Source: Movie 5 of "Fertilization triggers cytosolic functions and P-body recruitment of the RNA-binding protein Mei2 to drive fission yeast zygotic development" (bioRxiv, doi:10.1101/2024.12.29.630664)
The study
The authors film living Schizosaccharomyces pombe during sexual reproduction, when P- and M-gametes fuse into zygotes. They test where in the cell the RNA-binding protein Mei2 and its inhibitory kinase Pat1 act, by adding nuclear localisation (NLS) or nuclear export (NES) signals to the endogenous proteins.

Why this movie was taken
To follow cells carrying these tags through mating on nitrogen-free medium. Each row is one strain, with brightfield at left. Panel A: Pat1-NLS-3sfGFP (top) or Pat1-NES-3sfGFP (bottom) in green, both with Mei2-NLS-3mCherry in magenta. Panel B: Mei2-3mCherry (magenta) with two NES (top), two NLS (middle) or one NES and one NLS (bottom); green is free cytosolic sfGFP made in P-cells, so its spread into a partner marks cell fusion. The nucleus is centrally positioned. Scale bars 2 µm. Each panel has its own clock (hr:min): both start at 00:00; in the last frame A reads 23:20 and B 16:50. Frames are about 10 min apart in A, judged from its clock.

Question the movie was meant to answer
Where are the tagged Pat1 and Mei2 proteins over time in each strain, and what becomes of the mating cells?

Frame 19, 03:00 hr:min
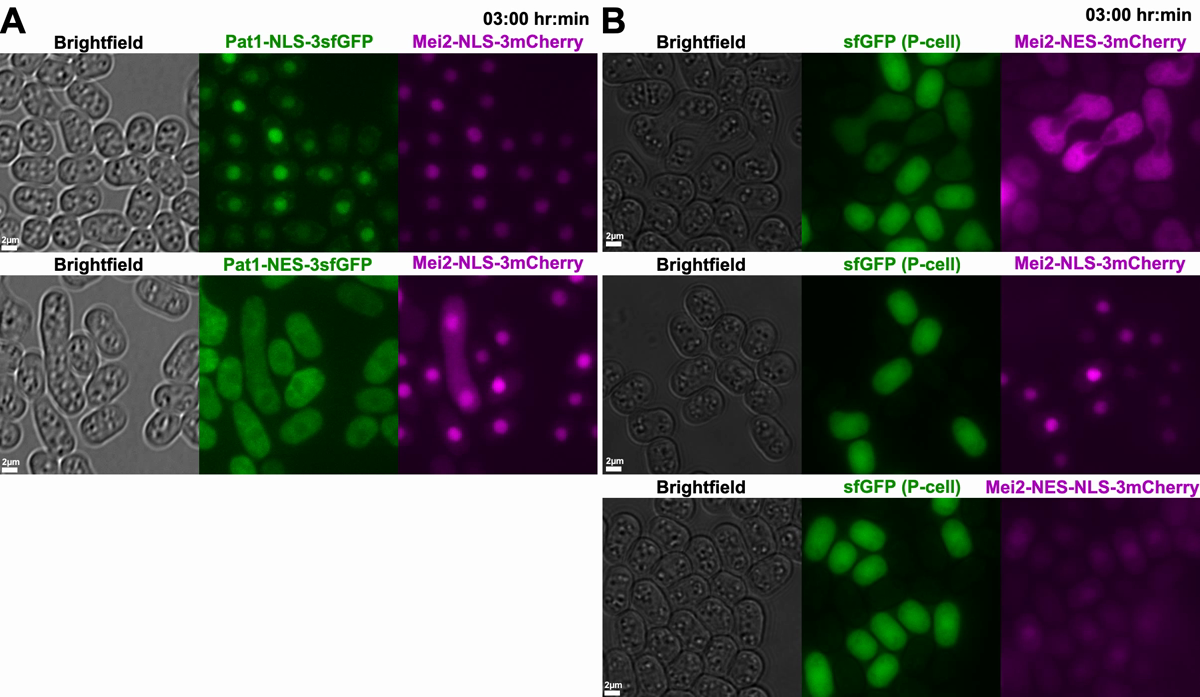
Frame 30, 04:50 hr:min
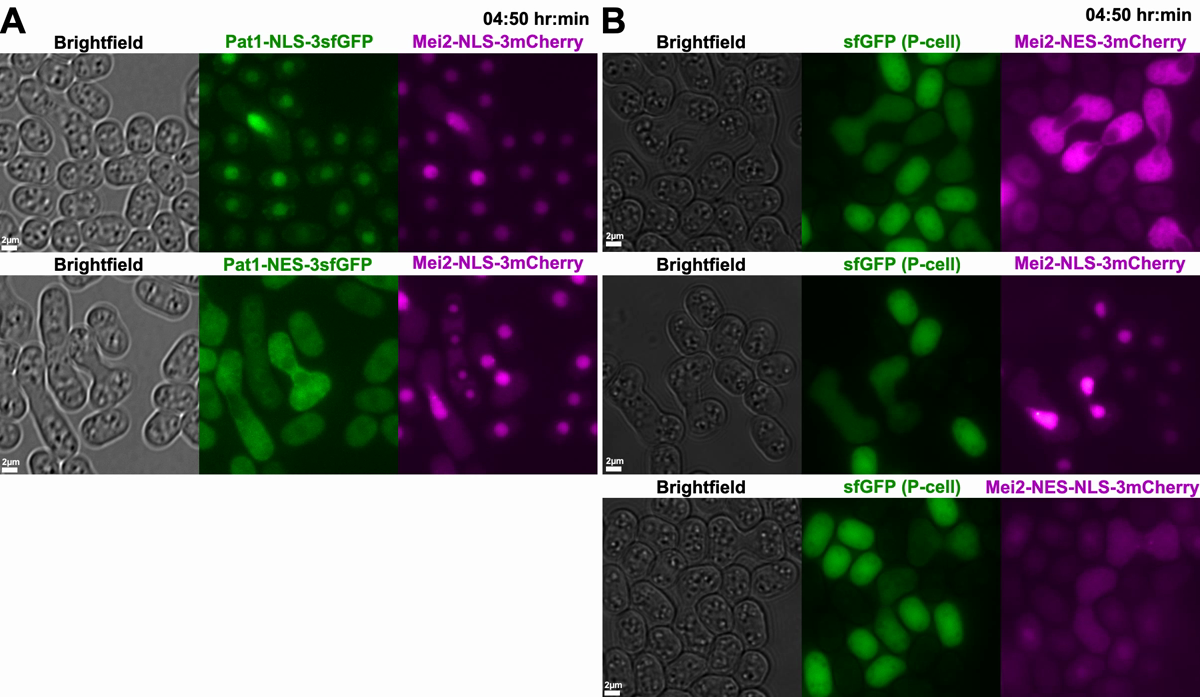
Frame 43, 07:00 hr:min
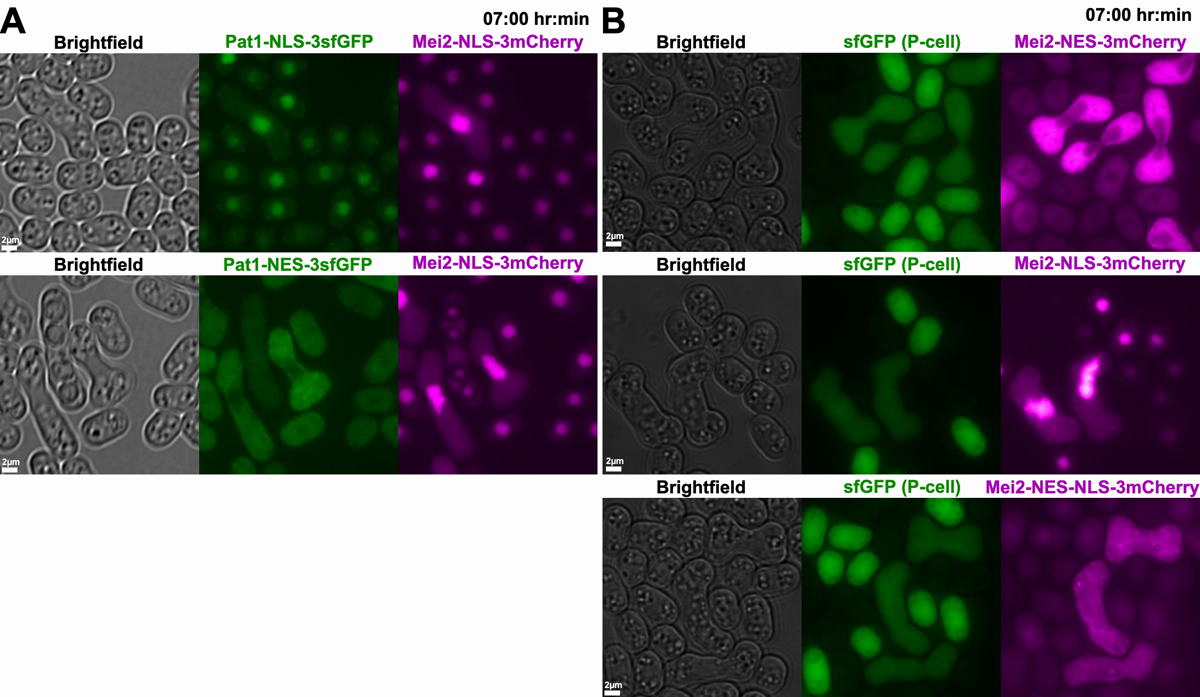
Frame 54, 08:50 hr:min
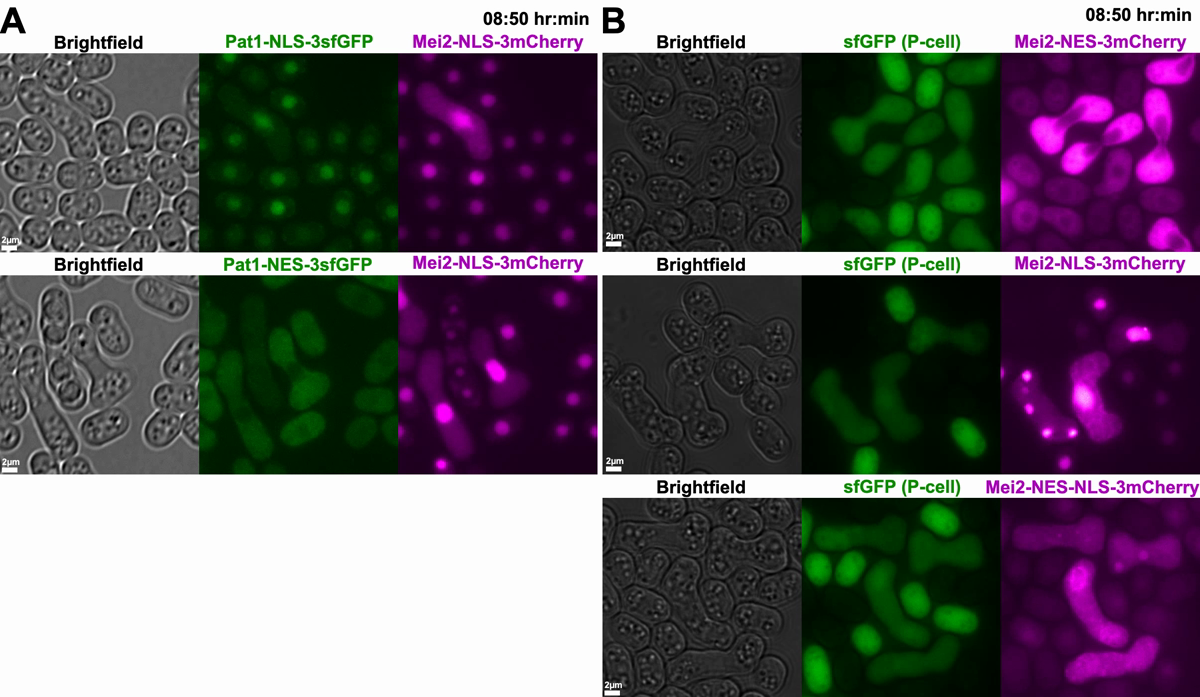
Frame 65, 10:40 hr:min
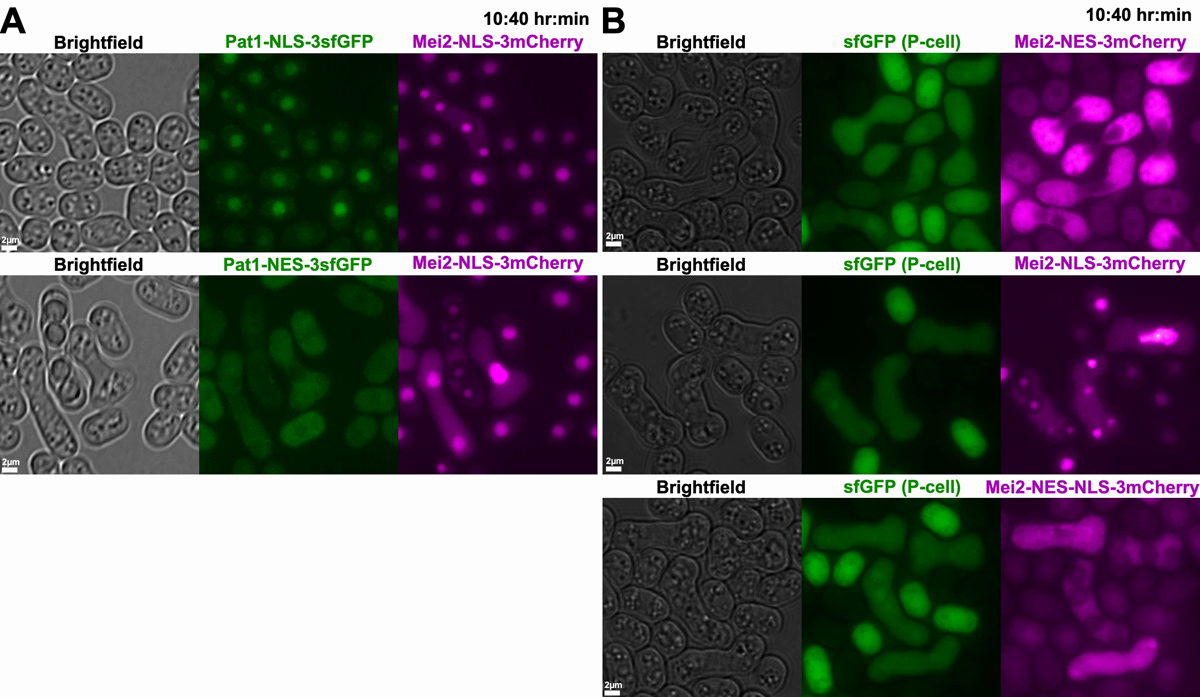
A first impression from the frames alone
Tagged Pat1 peaks in mating partners around fusion and then falls. Seen: two partner nuclei become the Pat1-richest in the Pat1-NLS field before and during nuclear fusion at 03:20 to 04:00, then the joined nucleus loses much of this by about 05:20. A second pair repeats the rise at 12:40 to 13:40. In the Pat1-NES row, a fusing pair is also brighter than its neighbours at about 04:00 to 05:20, while the older zygote in meiosis is dimmer. Similar behaviour in either compartment suggests a rise in total Pat1, not just import. Inference: gametes may load up on the inhibitor just before Mei3 must overcome it, giving a sharper switch, and then clear it.

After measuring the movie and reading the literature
Pat1 peaks around yeast mating, then falls
The meiosis-blocking kinase Pat1 rises in mating fission yeast cells, peaks at about the time the partners fuse and then declines during meiosis, which the authors already report and plot for the untargeted protein.

When fission yeast mate, the kinase Pat1 must hold Mei2 off until the partners fuse; the zygote-made inhibitor Mei3 then blocks Pat1. The first reader noticed that tagged Pat1 brightens in mating pairs and later fades. The movie cannot test why: panel A has no fusion marker, transcription reporter or pheromone mutant.

The peak is real in 4 of 4 pairs measured. In the nuclear-targeted row, GFP summed over pair 1 climbs from about 53,000 to 82,000 by frame 18, steps to 128,000 by nuclear joining at frame 24 and falls to 38,000 by frame 77; pair 2 steps from 80,000 to 121,000 between frames 76 and 80. The partner nuclei show the two largest gains of 22 and of 21 tracked nuclei. In the export-targeted row, where nothing saturates, both pairs peak at frames 24-30 and end at 10-13. Because total signal rises in either compartment, import or nuclear merging alone cannot explain it.

Several measurements cut against the claim as written. The slow early rise is shared by unmated neighbours (about +50%). One of six unmated export-row cells also rises, and one partner gains only 18%. Partner nuclei ranked 1 and 4 at frame 17, so 'richest before fusion' holds only from about frame 19. Whole-pair signal at 05:20 is down just 24%; the nuclear peak reads 223, 137, 211 at frames 30, 33, 34 as the nucleus stretches. The fall is clear in only 3 of 4 pairs: nuclear-row pair 2 stays bright and half collapses in brightfield.

Untargeted Pat1 in Movie 1 peaks and falls in 2 of 2 normal zygotes, though neighbours rise as well, and 2 of 2 pairs without Mei3 also rise and partly decline.

The paper already reports this: levels 'increased during mating and peaked shortly after cell-cell fusion', with whole-cell curves in Fig. 1E. Fig. S1 shows the brighter zygote nucleus, and Fig. S3D-E shows stills of these same strains. Only curves for the targeted variants are missing.

A rise in total Pat1 is supported. The idea that gametes stockpile inhibitor ahead of Mei3 to sharpen the switch is untested, and the timing does not favour it: the step comes at about fusion, an inferred time, when Mei3 also rises (Fig. 1C). Flatter late levels without Mei3 are not significantly different in the authors' test.

Verdict: a largely correct observation, overstated in speed of loss and early ranking, already plotted in the source paper. What remains is a step that does not depend on compartment, in four pairs.

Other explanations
1. Import or nuclear merging only (about 0.05): against, whole-pair signal rises in the NLS row and cytosolic signal rises in 2 of 2 NES pairs. For, import does contribute for untargeted Pat1 (Fig. 1E bottom).
2. Focus, nuclear shape or saturation makes the whole peak (about 0.05): against, unsaturated NES pairs and Movie 1 agree. It does explain the nuclear swings at frames 30-34 and so the apparent fast loss.
3. Photobleaching makes the whole fall (about 0.05): against, NES pairs end at 10-13 from 57-90, while five of six unmated cells keep about 30-90% of their frame-9 level. It is probably a minor part.
4. General starvation-driven increase, not tied to fusion (about 0.1 for the whole rise): explains the gradual part, which neighbours share; it does not explain the step.
5. Loading before fusion plus Mei3-dependent clearance as a switch device (about 0.1): Fig. 1E shows a pre-fusion rise and a flatter later curve without Mei3, but that post-fusion difference is not significant (p=0.57) and 2 of 2 mei3-deletion pairs in Movie 1 also decline.

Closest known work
Nearest: source preprint 10.1101/2024.12.29.630664 (opened): same rise, peak after fusion and fall for untargeted Pat1-3sfGFP. What is left: only the measured curves of the NLS and NES variants, four pairs.
PMC7815208 (opened at passages): the Mei3-Pat1-Mei2 cascade in zygotes; no Pat1 time course in the passages read.
PMC11750111 (opened at passages): phosphoproteome of mating cells, including a Pat1 site on Ste11; no Pat1 abundance curve in passages read.
PMC5760542 (opened at passages): model with Mei3 inhibiting Pat1 and bistable Mei2; no measured Pat1 pulse in passages read.
PMC1693924 (opened at passages): pheromone-induced genes; pat1 found only in a reference title.

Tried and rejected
All-nuclei comparison: the step is specific to the pairs over frames 17-20 and 76-79, less cleanly over 17-22. Saturation: present in NLS, absent in NES. Bleaching: tested with six unmated NES cells. Rejected NLS pair 2 as evidence of clearance. Rejected the frame-33 nuclear drop as rapid loss. Rejected the wording 'richest before fusion' for frames 13-17. Fixed regions are less reliable in frames 1-8 while cells settle. Literature searches gave no independent earlier report.

